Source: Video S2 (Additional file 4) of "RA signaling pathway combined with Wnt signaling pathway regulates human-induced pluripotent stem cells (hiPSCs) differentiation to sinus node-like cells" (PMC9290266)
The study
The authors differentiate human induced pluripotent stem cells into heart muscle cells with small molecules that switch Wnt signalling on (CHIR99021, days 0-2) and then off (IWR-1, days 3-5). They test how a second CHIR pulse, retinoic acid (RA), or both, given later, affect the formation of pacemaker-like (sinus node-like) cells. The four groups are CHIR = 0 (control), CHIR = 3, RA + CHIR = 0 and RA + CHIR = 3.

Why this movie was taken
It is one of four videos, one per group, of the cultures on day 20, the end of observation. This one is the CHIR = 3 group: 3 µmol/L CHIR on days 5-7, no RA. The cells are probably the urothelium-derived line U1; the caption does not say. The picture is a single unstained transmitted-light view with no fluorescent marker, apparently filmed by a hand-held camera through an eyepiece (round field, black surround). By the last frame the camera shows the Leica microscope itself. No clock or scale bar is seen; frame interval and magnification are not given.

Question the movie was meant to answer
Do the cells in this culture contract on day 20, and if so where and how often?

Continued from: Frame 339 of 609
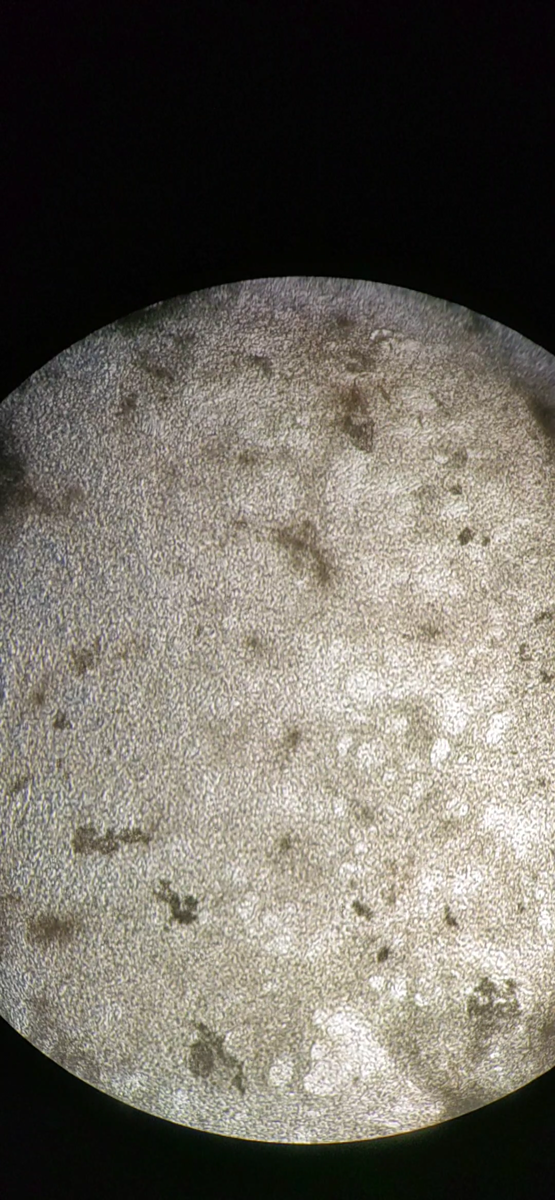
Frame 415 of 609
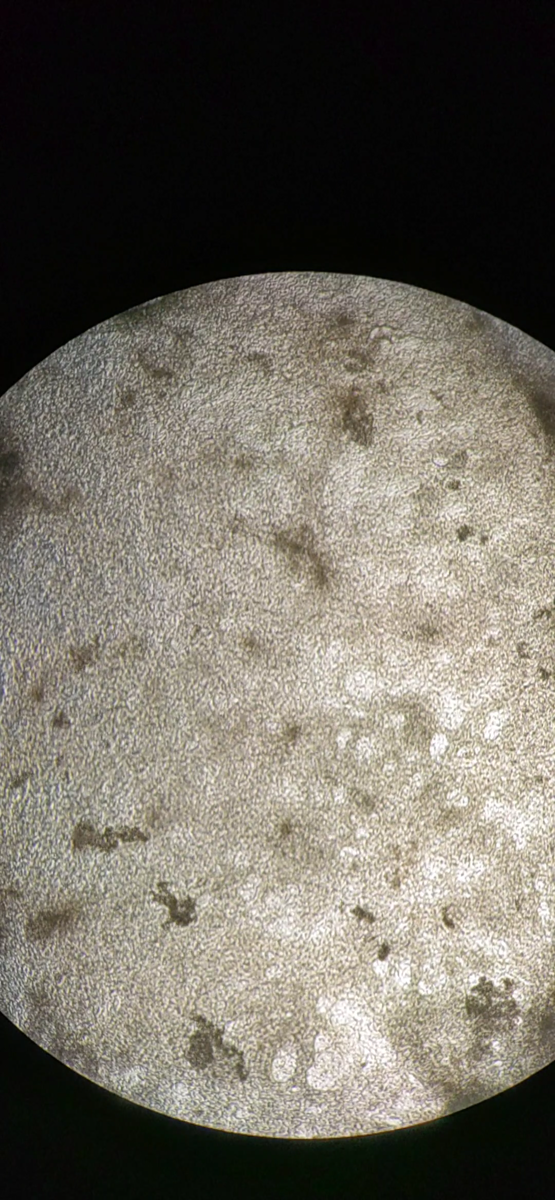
The sheet completes three more beats with its rhythm unchanged. The two small clumps are closest near frames 359, 387 and 416, so the interval ends at peak closure. The mid-sheet clump does not follow the pair exactly: at 390 and 415 the upper paired clump has been drawn down while the mid-sheet clump remains nearer the upper sheet, and at 402 it has come further down as the pair separates. Its delay is the same seven frames as before.

That delay is not peculiar to one clump. From the oblong upper-middle clump down to the lower margin, each level reaches its furthest point later than the one above, so that roughly two thirds of a beat separates the far upper sheet from the lower margin. A wave of activation passing through weakly coupled cells would do this; so might a calcium or mechanical wave. Movement alone cannot tell which, nor locate the pacemaker, though the order points to the upper side of the field or beyond it.

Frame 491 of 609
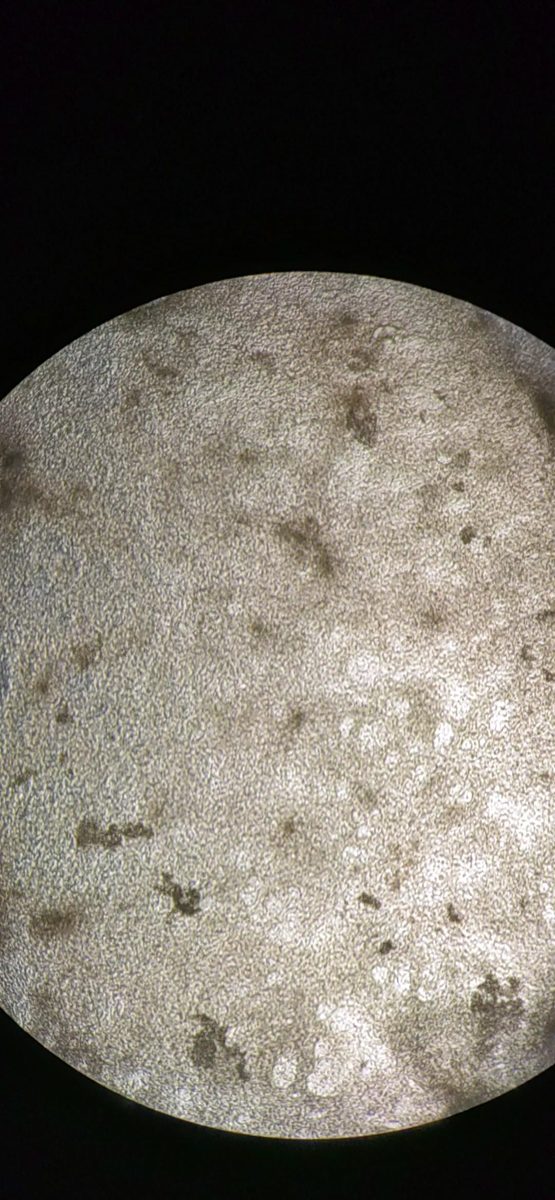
The sheet beats twice more and ends with the paired clumps apart. They are closest near frames 444 and 473, still partly together at 453, and at full spacing at 491; the next closure is due near 501. No interval between beats departs from 28.4 frames by more than half a frame so far. Such timing fits one pacemaker region regaining threshold at regular intervals.

The downward sequence persists. The mid-sheet clump is still near the upper sheet at 440, when the pair has mostly closed, and comes lowest only near 452. At 415 and 491 it happens to lie at nearly the same place, passing through the same point in opposite phases, while landmarks on its upper side are contracted in one view and recoiled in the other. This is what a fixed delay produces and gives no reason to place the clump in a separate layer.

The far upper sheet moves least, but it moves in time with the rest and ahead of it. The paired dark clumps again rest slightly closer together than at the previous beats.

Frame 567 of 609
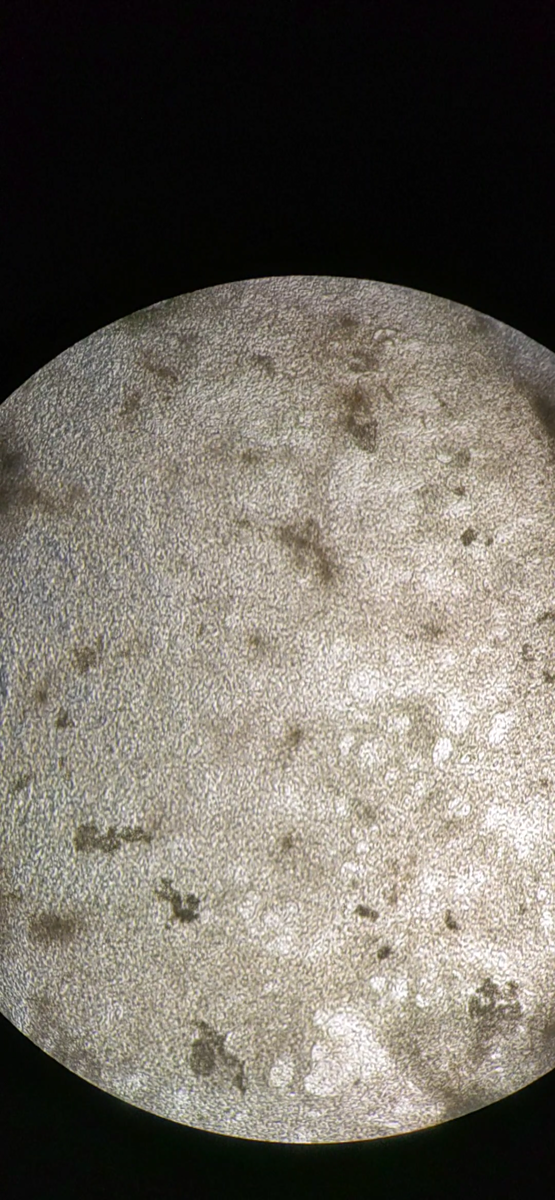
The sheet completes two more cycles and ends partway through relaxation from a third. The two small clumps are closest near frames 501, 530 and 558, and are reopening at 567. That makes 20 beats since the first closure near frame 19, 28.4 frames apart. Such regularity fits one dominant pacemaker region, whose identity and location stay unknown.

Mid-sheet again moves late: its clump is still far from the pair at 529 and 554, then near at 542 and 567 as the pair parts. By 567 its neighbours are displaced toward the lower culture as well, while the oblong upper-middle clump is well on its way back. The delay is thus shared by everything at one level and grows steadily from the upper sheet to the lower margin, and it has not changed since the first beats. Slow conduction through sparse gap junctions would explain it, as would a slow mechanical or calcium wave; calcium or voltage imaging could separate these.

The upper dark clump has by now turned about 30 degrees and rests clearly nearer its neighbour than at the start, so it is probably loosely attached.

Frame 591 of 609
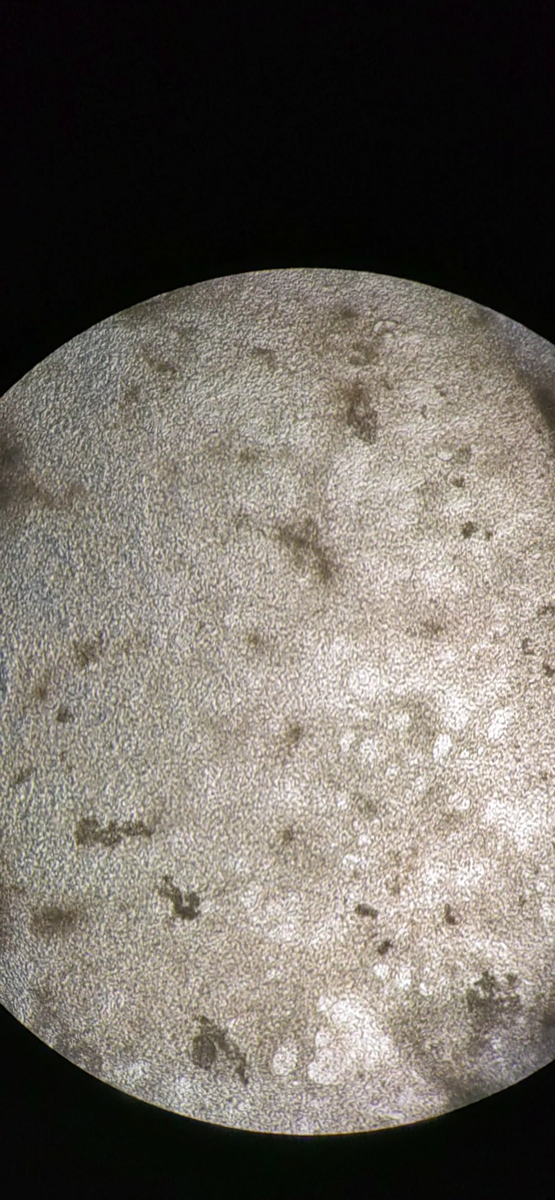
One beat can be followed here as it passes down the sheet. The oblong upper-middle clump turns at about frame 572 and starts down. The two small clumps are widest at 575, are closing by 579 and are closest near 587, opening slightly by 591. Mid-sheet spots nearer the pair turn at about 577, and the clump closest to the pair only at about 581; it is still moving down at 591, when the oblong clump has started back. The pale bodies at the lower margin move toward the pair from the opposite side because their level is nearly half a cycle behind the upper-middle sheet.

The start of movement is thus delayed by about nine frames between the upper-middle sheet and the mid-sheet clump. Later activation, perhaps through sparse gap junctions, fits a delay seen at both the start and the end of the pull and with little loss of local shortening. Damped towing through soft tissue is less likely but not excluded, and neither identifies pacemaker-like cells. The rhythm predicted this beat; the next closure would fall near 615, after the recording ends.

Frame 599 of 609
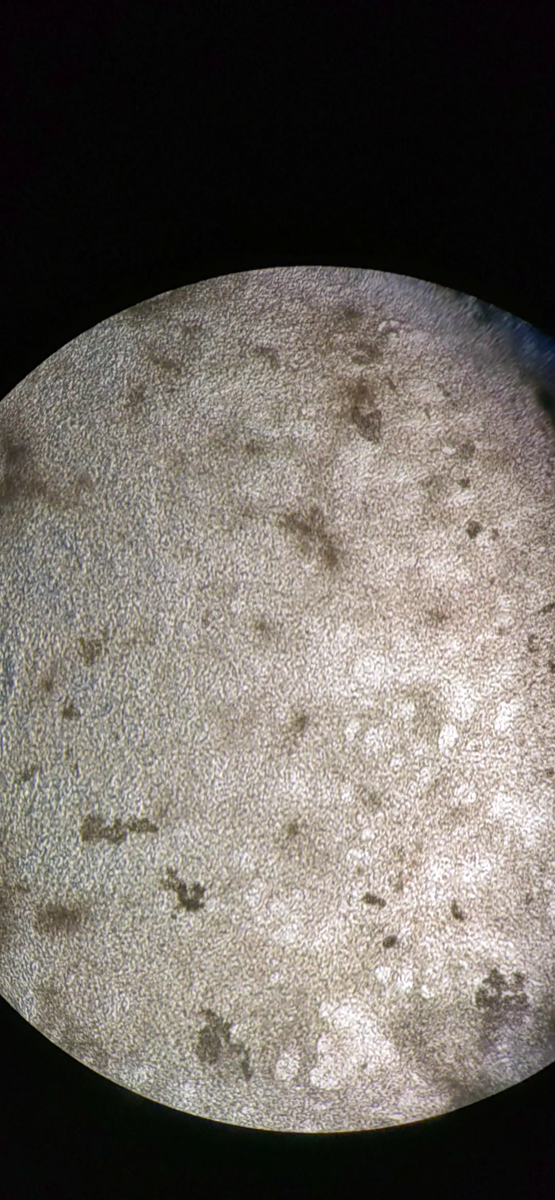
The sheet lengthens again after the beat that brought the pair closest near frame 587. The two small clumps separate steadily and are still widening at 599, short of their full resting distance. The oblong upper-middle clump has returned almost completely, the pale rounded cells or spaces are on their way back, and the pale bodies at the lower margin have moved outward. The far upper sheet makes its small excursion too; the growing fringe there is optical.

The mid-sheet clump nearest the pair is still being pulled down until about frame 593 and has recovered only partly by 599, as at every earlier beat. Recoil takes longer than the pull at the pair, which fits gradual calcium removal and cross-bridge release. Because each level is at a different point in the cycle, the tissue as a whole has no common resting phase: cells in the upper-middle sheet are probably already approaching threshold while mid-sheet cells are still releasing. The pair would be expected to close again near frame 615.

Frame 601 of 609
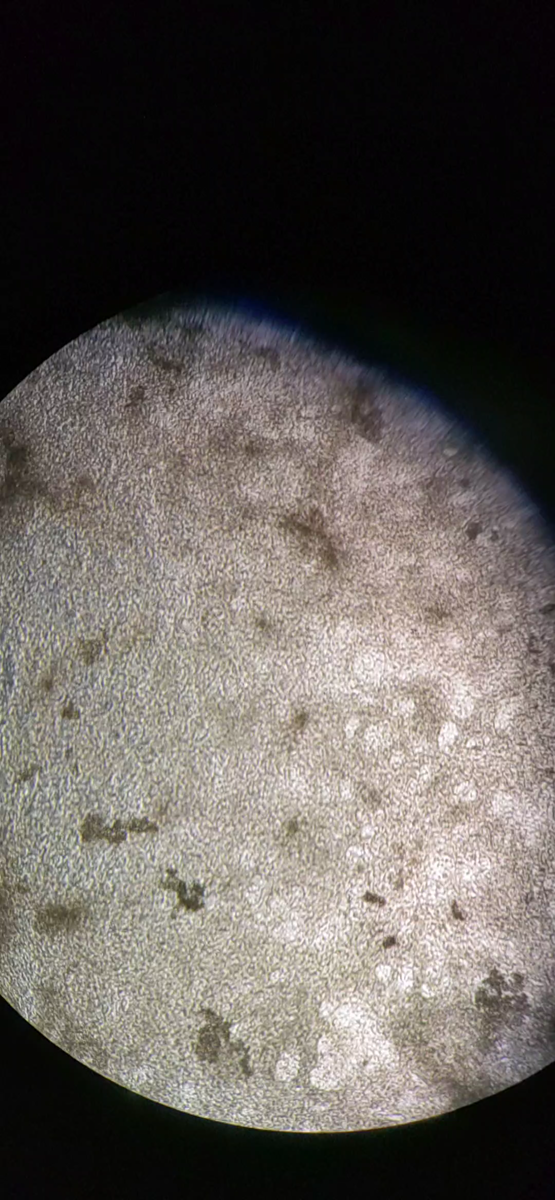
The sheet is still recoiling. The mid-sheet clump and the spots above it continue back toward the upper sheet, covering a further few tenths of a percent of the field's width, and the two small clumps widen slightly. The oblong clump in the upper-middle sheet has stopped and is about to turn, and the pale bodies at the lower margin hardly change. The movement is small because only two frames pass, but it has the direction and speed that each earlier beat showed at this stage, about 14 frames after the pair was closest.

Mid-sheet sarcomeres are therefore probably still letting go as calcium is cleared, while cells further up, which relaxed earlier, drift back toward threshold through HCN current and calcium cycling. None of this is directly visible. The darkness that sweeps over the far upper sheet is the camera losing alignment with the eyepiece, not cells retracting or detaching. The pair's next closure, expected near frame 615, falls beyond the recording.

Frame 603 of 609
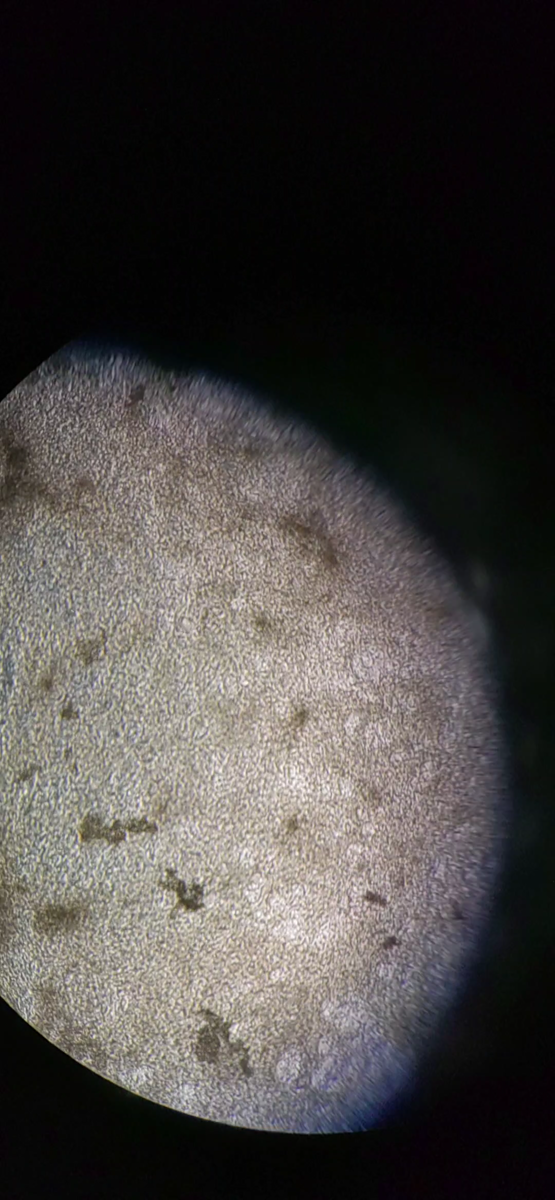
Recoil continues in the part of the sheet that remains visible. The mid-sheet clump and the spots above it again move back toward the upper sheet, by about as much as in the previous two frames. The two small clumps scarcely widen and are close to their full resting distance. The oblong upper-middle clump shows the first slight shift back down, which would be the start of the next contraction there, though one step of this size is uncertain.

This is where the rhythm places each level, about 16 frames after the pair was closest: mid-sheet finishing its relaxation, the upper-middle sheet near threshold. Calcium has probably been cleared far enough at the pair to keep most cross-bridges detached, which produces little movement to see.

The pale rounded cells or spaces and the far flank fade or vanish because the camera is leaving the eyepiece, not because cells detach or die. Movement can be judged only for the landmarks that remain visible.

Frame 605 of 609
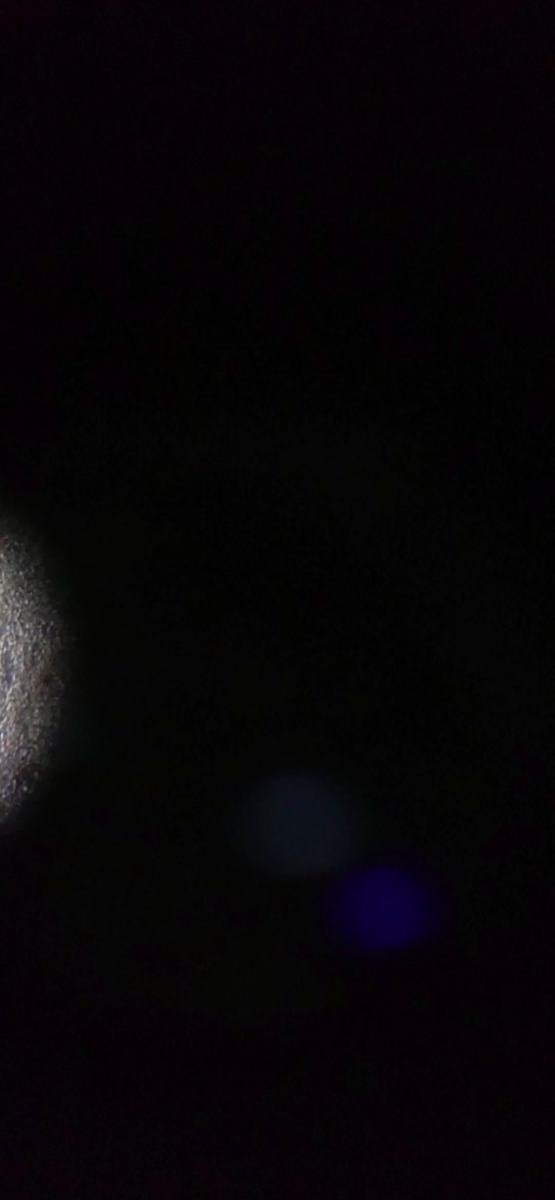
The culture's behaviour can no longer be followed: the camera has slipped off the eyepiece, leaving only a sliver of the sheet with no trackable pair of clumps. The darkness and faint glows are optical and say nothing about contraction, detachment or death. In the last readable state, at frame 603, mid-sheet was finishing its recoil and the paired clumps were close to their resting distance. Their next closure, due near 615, falls beyond the recording.

The movie therefore answers its question up to this point. The sheet contracts repeatedly, in a fixed order from the upper sheet toward the lower margin, with 21 closures of the paired clumps between frames 19 and 587, about 28.4 frames apart. That is about 63 per minute if the video runs at 30 frames per second, which is not stated. Such regularity fits coupled, spontaneously active cardiomyocytes. Whether the CHIR pulse made any of them sinus node-like needs markers, electrical recordings and comparison with the other groups.

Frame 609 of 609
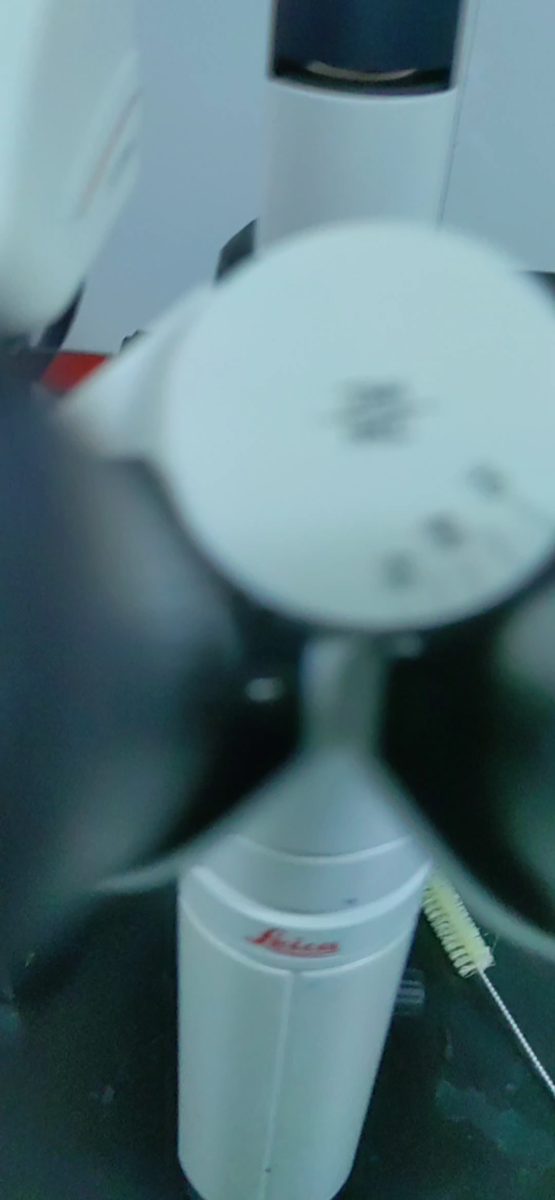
The culture is out of view for the whole interval, so these frames give no information about the cells; the camera has left the eyepiece and shows only the Leica microscope. Mid-sheet was finishing its recoil when last readable, at frame 603, and the closure of the paired clumps due near frame 615 would fall after the recording, so no expected closure is missing.

The conclusion from the last note stands: the sheet contracted and recoiled at steady intervals, level after level, as coupled, spontaneously active cardiomyocytes could. What remains open is where each beat began, whether the passage down the sheet was electrical conduction or a slower calcium or mechanical wave, and whether the cells setting the pace are sinus node-like. Voltage or calcium imaging could address the first two. The third needs pacemaker markers such as HCN4, SHOX2 or TBX18, action-potential recordings and comparison with the control group.

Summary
This day-20 sheet, derived from human iPS cells, contracts spontaneously, almost certainly because it holds coupled cardiomyocytes. Their membranes probably drift to threshold through HCN current and calcium cycling, calcium release then engages the sarcomeres, and gap junctions probably spread the impulse; none of this is directly visible.

The sheet is already moving at frame 9. Two small dark clumps in the lower culture are drawn together 21 times between frames 19 and 587, every 28.4 frames; no interval departs from this by more than about half a frame. Each closing takes about 11 frames and the opening about 17, and the sheet as a whole is never still. Each beat travels: the far upper sheet reaches its furthest point first, then the upper-middle sheet, mid-sheet and finally the lower margin, about 20 frames later. Embedded spots return to the same spacing after every beat, so the tissue recoils elastically. Mid-sheet was still finishing a recoil at frame 603, before the camera left the eyepiece.

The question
Yes, this culture contracts on day 20. The movement is real tissue movement, because landmarks approach and separate while the round edge of the field does not move with the beat. Where: almost the whole visible sheet takes part. Displacement is greatest in mid-sheet and the upper-middle sheet, about 2% of the field's width, and least at the top, but local shortening is 6-11% at every level. The order points to an origin on the upper side of the field or beyond it. How often: about 63 per minute at 30 frames per second, an unstated rate. The control-group movie also beats, at about 27 frames per beat, so beating alone shows neither an effect of CHIR nor pacemaker identity.

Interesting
1. Shortening passes down the sheet as a front, in the same order at every beat. If the field is a few millimetres wide and the rate is 30 frames per second, the front moves at well under 1 cm/s, slower than the 1-4 cm/s reported for iPS-derived nodal, atrial and ventricular monolayers (PMC9583221). Very weak coupling or a slow calcium or mechanical wave could explain this. I am sure of the order, less sure of its cause: the front runs almost exactly along the frame, so an imaging contribution is not fully excluded, although the RA + CHIR = 3 movie, apparently filmed the same way, shows no such steady gradient. Voltage or calcium mapping, with and without a gap-junction blocker, could decide.

2. The paired dark clumps creep together over the movie: their resting distance falls by about a fifth and the upper one turns about 30 degrees, while embedded spots show no such change. They are probably loosely attached aggregates or dead cells ratcheted by each beat. I am sure of the creep, moderately sure of the reason. Viability staining and focusing through the layers could test it.

3. The dark clumps also move several frames ahead of the embedded tissue beside them. They may lie in another layer or be pushed by fluid. I am fairly sure of the difference, unsure why. Optical sections during beating could show which layer contracts.

